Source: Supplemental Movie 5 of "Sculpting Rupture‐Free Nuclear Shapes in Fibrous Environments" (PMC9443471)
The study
The authows build suspended networks of polystyrene fibres of controlled diameter and spacing, coated with fibronectin, to imitate fibrous extracellular matrix. They study how fibre diameter and arrangement affect cell spreading, the forces cells exert, and the shape of the nucleus.

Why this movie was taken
It belongs to the experiments on pairs of fibres with different diameters. A droplet of cell suspension is added to the network and a cell is filmed after contact. The cells are most likely C2C12 mouse myoblasts, as in the matching figure; the movie itself does not say. No drug treatment is mentioned. Single panel, greyscale transmitted light with a 20x objective, no fluorescent marker. Labels give the horizontal fibres as 200 nm (upper) and 800 nm (lower), and the vertical support fibres at left and right as 2000 nm. Fibres are fused where they cross; fibre position is used to estimate force. The printed clock (h:min) runs from 00:00 to 01:00; the stated frame interval is 1 to 3 min. Scale bar 50 µm.

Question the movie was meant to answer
How do the cell's shape and its interaction with each fibre change over time when the two fibres differ in diameter?

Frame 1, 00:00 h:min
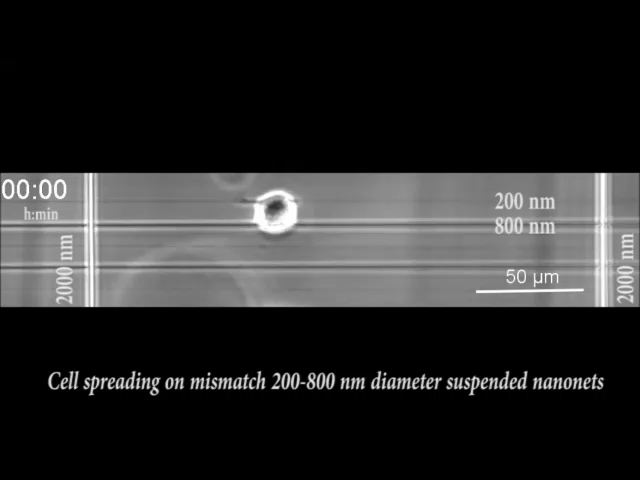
A single cell, probably a C2C12 myoblast, has just been caught by two suspended, fibronectin-coated fibres and is about to convert from a ball into an attached, tension-bearing cell. Normally, integrins bind fibronectin and cluster into adhesions, actin polymerisation pushes membrane out along the fibre, and myosin II pulls back on the new anchors. The cell can adhere only where there is fibre, so each strand offers it a different surface: the 200 nm fibre is highly curved, offers little area and bends easily, while the 800 nm fibre offers more area and is much stiffer. Because the fibres are fused at their crossings, inward bending would report contractile force. The experiment asks how one cell divides its spreading and pulling between these unequal supports.

At 00:00 the cell is still essentially unspread: its body is about 20 µm across, rounded and thick enough to refract light into a bright rim. It already bridges both fibres, roughly 11 µm apart. A short, thin extension lies along the 200 nm fibre toward the nearer support, with a fainter hint opposite, possibly the first protrusions; none is evident along the 800 nm fibre, although that fibre's own fringes could hide a thin one. Both fibres are straight, and their spacing is the same on the two sides of the cell, so no force large enough to bend either is visible yet.

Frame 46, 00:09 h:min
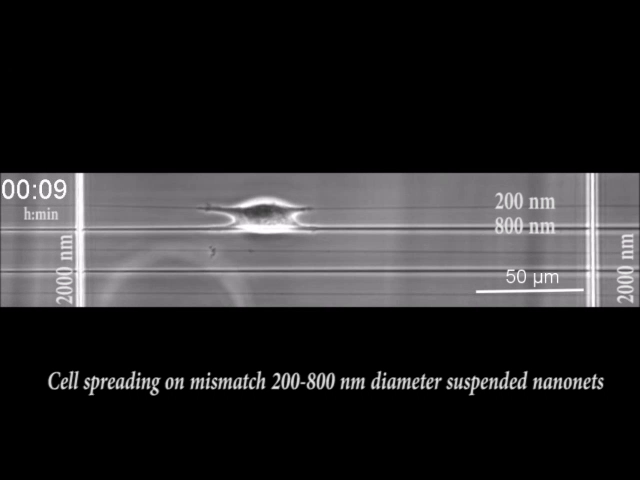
The cell is now spreading actively, probing both fibres first and then drawing its body out between them. By 00:03 its extensions along the 200 nm fibre have lengthened on both sides, confirming that the earlier wisps were protrusions, and extensions on the 800 nm fibre, fainter against that fibre, already reach about as far. Tip-to-tip reach on the thin fibre rises from about 30 to 46 µm in those first minutes, then more slowly to roughly 54 µm, with about 51 µm on the thick one. Outreach is therefore similar on both diameters. Protrusion is probably driven by actin polymerisation and stabilised by new integrin adhesions.

The body follows, elongating most between 00:06 and 00:09. Its free edges bow inward, first on one side and then on both, as expected when cortical actomyosin pulls between two anchored lines. The overhang beyond the 800 nm fibre becomes shallower, though a focus change at this step may exaggerate that, while a thick dome remains beyond the 200 nm fibre. The thin fibre begins to slope toward the cell by 00:06 and is drawn in by a little over 1 µm at the tips by 00:09, while the 800 nm fibre stays straight. The cell is thus already contracting against its anchors while it spreads.

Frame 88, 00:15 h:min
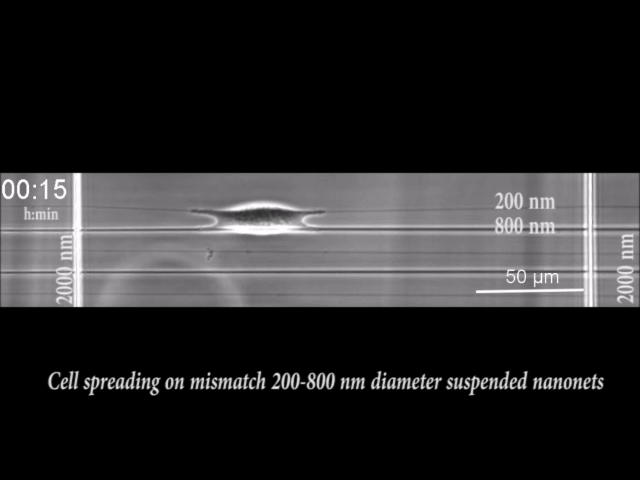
The cell has moved from sending out fine extensions to filling in behind them, and its pull on the weaker fibre keeps growing. Tip-to-tip reach on the 200 nm fibre grows modestly, from about 54 to 63 µm, while the body spanning the two fibres widens much more, from roughly 28 to 41 µm at its narrowest. The concave edges advance outward on both sides at a fairly steady pace. Actin-driven spreading and new adhesions along each fibre probably carry those edges forward, while cortical tension keeps them arched. The dome beyond the 200 nm fibre flattens as it lengthens, so stored cell volume is being redistributed along the fibres.

The 200 nm fibre slopes nearly twice as steeply inward from its supports as at 00:09, narrowing the gap by about another 1 µm, while the 800 nm fibre moves by about 0.1 µm at most. Contraction, probably by myosin II, thus bends the compliant fibre first. Unequal deflection does not by itself mean unequal force: a slowly spreading cell held only by these two fibres should pull on them about equally in opposite directions.

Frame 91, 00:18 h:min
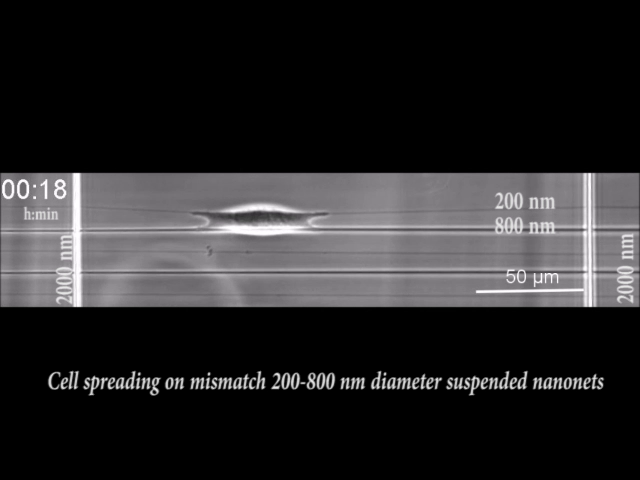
The cell is now mainly filling in between its two anchored edges and tightening its pull, with little further outreach. Tip-to-tip length on the 200 nm fibre barely changes, at about 63 to 64 µm, whereas the body at its narrowest widens from roughly 39 to 46 µm. Both concave edges advance at about 1 µm/min, so the bays behind the extensions are shrinking. Adhesions are probably being added along both fibres behind tips that have nearly stalled, letting the arched cortex creep outward.

The 200 nm fibre is drawn inward by nearly another 1 µm, leaving a gap of about 8 µm, while the 800 nm fibre shows no clear deflection. This supports contraction growing alongside spreading, most likely through myosin II, although a fixed force spread over a changing contact length could also alter the fibre's shape. The dome sinks with the fibre but keeps nearly the same height above it, so the earlier flattening has slowed.

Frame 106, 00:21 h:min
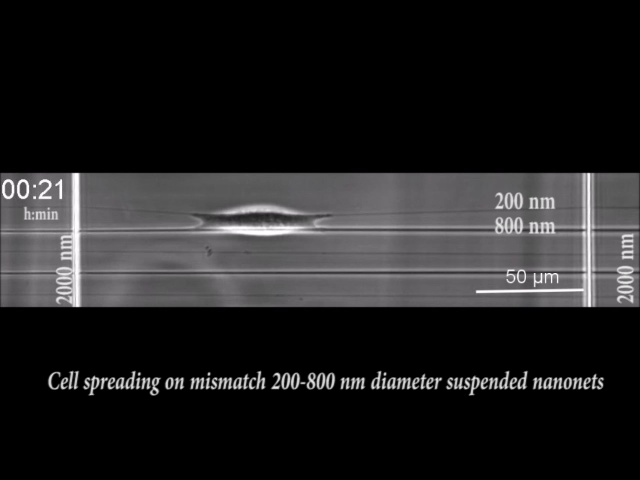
The cell continues the same programme, filling in behind its leading tips while shortening the distance between its two supports. The body at its narrowest widens from about 46 to 52 µm, but tip-to-tip reach on the 200 nm fibre gains only about 2 µm. Both concave edges still advance at roughly 1 µm/min, so only short horns now project beyond the body on the thin fibre. Steady filling behind nearly stalled tips fits adhesions being added along fibre the cell has already explored, with the contractile cortex keeping the free edges arched.

The 200 nm fibre is drawn in by about another 0.5 µm, leaving a gap of just over 7 µm at the tips, and its slopes on both sides steepen about as fast as before, so the pull is still growing rather than levelling. The 800 nm fibre now also tilts slightly toward the cell on both sides, by about 0.2 µm, whereas the parallel fibre that carries no cell stays flat. The stiff fibre is therefore probably starting to yield to the same contraction. The thick dome persists at similar height, so the cell still holds unspread volume.

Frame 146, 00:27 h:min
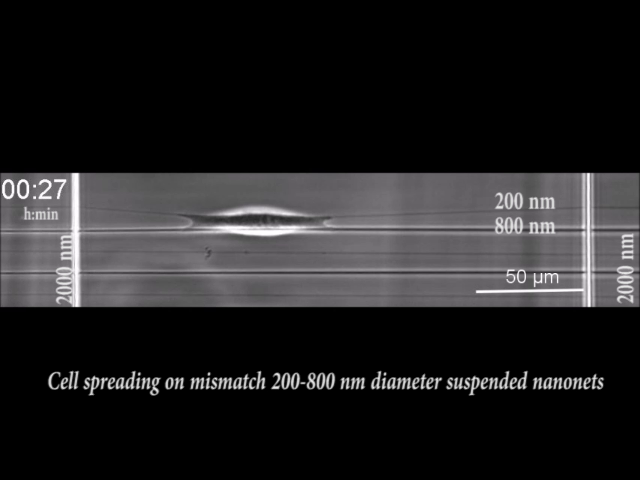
The cell keeps filling in between the fibres at a nearly constant pace, and one end has resumed exploring the 200 nm fibre. The body at its narrowest widens from about 52 to 62 µm, with both concave edges advancing at roughly 0.8 µm/min. Tip-to-tip reach grows from about 66 to 72 µm, almost entirely at the end nearer its 2000 nm support and mostly after 00:24; reach on the 800 nm fibre is much the same, about 71 µm. The opposite tip on the thin fibre barely moves, so the advancing edge nearly catches up with it. The earlier stall was therefore not permanent at both ends. Local actin assembly and new adhesions could restart one tip independently, perhaps an early sign of polarity, though the cell still spreads in both directions.

The 200 nm fibre goes on bending: its slopes on both sides steepen by about a quarter, and on the far side of the cell the gap at a fixed place closes from 7.6 to 6.7 µm. The 800 nm fibre also bows slightly further inward, now about 0.2 to 0.3 µm, so contraction is loading both anchors and has not yet balanced the thin fibre's resistance. The thick dome beyond the 200 nm fibre sinks only slightly, so the cell still holds volume it has not spread.

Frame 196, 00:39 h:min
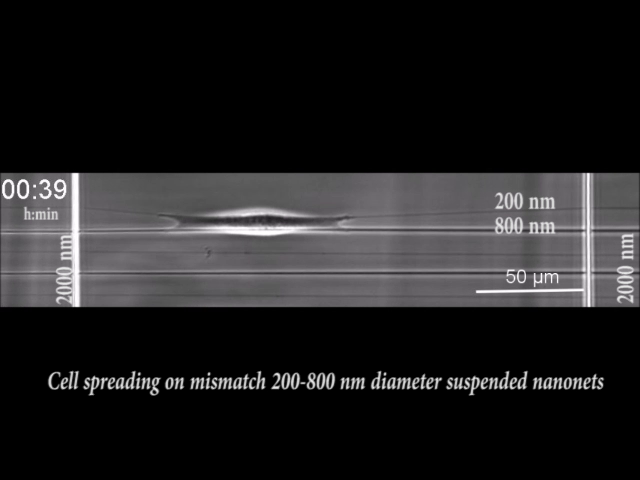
The cell is now reaching outward at both ends again, faster than it fills in behind, so the single-ended restart suggested at 00:27 has not become polarity. The far tip, stalled before, moves first, by 00:30. The tip nearer its 2000 nm support follows after 00:30, while the far one pauses around 00:33 to 00:36 and then advances. Each tip gains about 9 µm, taking reach on the 200 nm fibre from roughly 72 to 90 µm; the cell's fronts on the 800 nm fibre keep pace, at about 87 µm. The offset pauses probably reflect local cycles of actin assembly and adhesion at each end rather than one cell-wide switch.

The concave edges advance more slowly, at about 0.5 µm/min, so the body at its narrowest widens from about 62 to 73 µm and the horns lengthen again. The cell tapers into thinner arms around a thick centre that sinks only slightly, probably because it holds the nucleus. Inward bending slows sharply: the 200 nm fibre's slopes steepen by only about a tenth in twelve minutes and the far-side gap hardly changes, while the 800 nm fibre keeps its slight inward bow. Spreading therefore continues under tension that is held, or rising only slowly.

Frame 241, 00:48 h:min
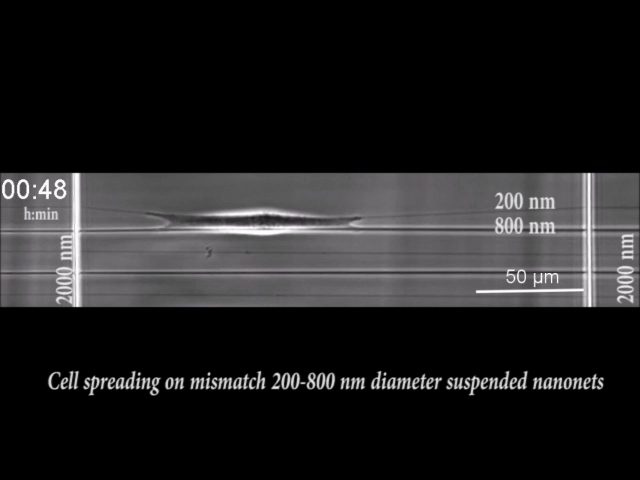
The cell is still spreading in both directions, but filling in has caught up with outreach. Reach on the 200 nm fibre grows from roughly 91 to 101 µm, and the body at its narrowest from about 73 to 84 µm. The far tip makes nearly all its advance by 00:42 and then stalls; the tip nearer its 2000 nm support keeps going until about 00:45 and then slows. Both concave edges advance steadily throughout, so the far horn shortens as the edge closes on its stalled tip. Intermittent tips with steady filling again suggest that local actin assembly explores the fibre while adhesions consolidate behind.

The thick centre keeps nearly the same height while its shoulders sink into the arms, giving a peaked spindle. Cytoplasm is probably being drawn outward around a bulky nucleus, though the nucleus cannot be resolved. The 200 nm fibre is drawn in a little more, closing the far-side gap by about another 0.6 µm, and the 800 nm fibre stays slightly bowed toward the cell. Contractile load therefore seems to creep up as the cell lengthens, although new contact farther along the fibre could also change its shape.

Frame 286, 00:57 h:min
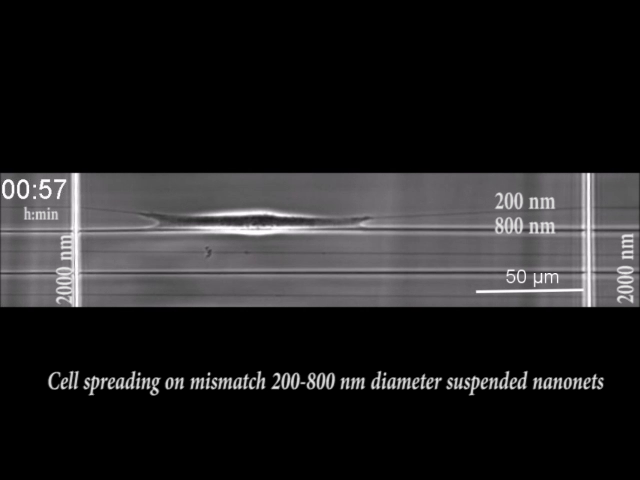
The cell keeps elongating at both ends, and both tips restart after a shared pause, so it shows no clear sign yet of choosing a direction. Reach on the 200 nm fibre grows from roughly 101 to 109 µm. Both tips barely move until 00:51; the one nearer its 2000 nm support then creeps forward, while the far tip waits until after 00:54 and gains about 4 µm. The concave edges behind them do not pause: both advance steadily at about 0.5 µm/min, so the far edge closes to within about 3 µm of its stalled tip by 00:54, just before that tip jumps. Filling in is thus largely independent of the tips, as expected if the arched cortex creeps along fibre already held while tip protrusion comes in bursts.

The central peak softens into a longer, lower spindle, and its thickest part slides about 3 µm toward the nearer 2000 nm support. The nucleus is probably being moved or flattened as the two arms pull on it, though it is not resolved. The 200 nm fibre bends slightly further, with the far-side gap about 0.3 µm narrower, and the 800 nm fibre keeps its slight inward bow, so extension continues without loss of tension.

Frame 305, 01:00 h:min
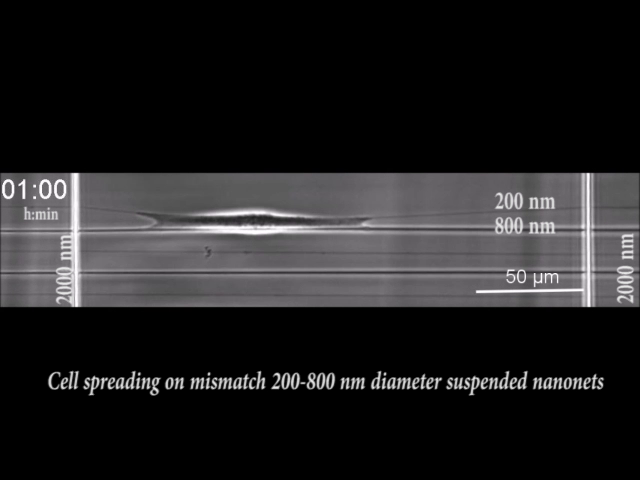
The cell gains only a little more ground and finishes the hour as a long, anchored spindle that is still bridging both fibres. The tip nearer its 2000 nm support advances 1 to 2 µm along the 200 nm fibre, while the far tip, which had just moved, holds still. Reach is then about 110 µm, and the cell's fronts on the 800 nm fibre are nearly as far apart, about 105 µm, so the two diameters have supported similar spreading. This again fits local, intermittent actin assembly and adhesion at each end, and one short step is not evidence of polarity. The concave edges creep about 1 µm outward at each end, and the thick centre slides about 1 µm more toward the nearer support.

The 200 nm fibre remains drawn in, by over 5 µm on the far side of the cell, so tension probably persists. The 800 nm fibre is bowed toward the cell by about 0.4 to 0.5 µm, whereas the parallel fibre without a cell lies flat. It was straight at 00:00, so this is real bending under contraction rather than an original misalignment. The thin fibre yields roughly ten times more, in the direction its compliance predicts.

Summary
The cell, probably a C2C12 myoblast, anchors to two fibronectin-coated fibres and turns from a ball into a tension-bearing spindle. Actin-driven protrusion, integrin adhesion and myosin II contraction probably drive this, though no molecule is labelled. At 00:00 it is rounded, about 20 µm across, and already bridges both fibres, which are straight. By 00:03 thin extensions reach similar distances along both, and by 00:09 the free edges bow inward and the 200 nm fibre has begun to yield. From 00:09 to 00:27 the cell mainly fills in behind its tips and draws the 200 nm fibre inward, narrowing the gap from about 11 µm at the start to between 6 and 7 µm. From 00:27 to 01:00 the tips advance in separate bursts while the concave edges fill in steadily. Inward bending continues, but about four times more slowly. Reach on the thin fibre grows from about 72 to 110 µm, with nearly the same reach on the thick one. The thick centre lowers and, after about 00:48, slides 3 to 4 µm toward the nearer support. The cell elongates both ways without choosing a direction or detaching.

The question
The movie answers it partly. Shape is clear: the ball at 00:00 becomes a concave-sided, two-fibre spindle by 00:15 and a spindle about 110 µm long by 01:00. Spreading is nearly equal on the two fibres (about 54 and 51 µm at 00:09, 72 and 71 µm at 00:27, 110 and 105 µm at 01:00, thin fibre first). In glioma cells on separate 135 and 500 nm fibres, spreading rates were also similar (PMC9982589). Bending is unequal. The 200 nm fibre is drawn in by more than 5 µm by 01:00; the 800 nm fibre, straight at first, bows inward from roughly 00:15 to 00:21 and reaches only about 0.5 µm, while a neighbouring fibre without a cell stays flat. A slowly moving cell held by just these two fibres should pull on them about equally in opposite directions, so the difference mainly reports stiffness, not unequal force. The study's equal-diameter movies show cells forming two-fibre spindles on 200, 350 and 800 nm pairs too. One cell per condition cannot isolate the effect of diameter, and adhesions are not visible here.

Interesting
1. Bending of the thin fibre slows sharply after about 00:27, nearly stops until 00:39, then creeps on: its slopes steepen by about 30% by 01:00 while reach grows by half. Force may be rising slowly, or the stretched fibre may stiffen and hide a larger rise. The slowing is fairly certain, its cause is not. Calibrated fibre mechanics, with myosin II inhibition after 00:27, would test this.

2. The two tips pause and restart at different times, notably from 00:24 to 00:48, yet both concave edges advance at a steady pace, about 0.5 µm/min after 00:27, even while a tip is stalled. Tip protrusion and filling in may be separately controlled. Confidence is moderate, given one image every 3 min and one shared pause near 00:51. Fast imaging of actin and paxillin, with local protrusion block at one tip, would test coupling.

3. The cell overhangs both fibres throughout, but more beyond the thin one (roughly 4 to 5 µm against 2 to 3 µm). The nucleus or unspread volume may sit toward the thin fibre. Confidence is low, because the bright halo obscures the cell's edge. Confocal imaging of labelled nucleus and membrane, including equal-diameter pairs, would show this.

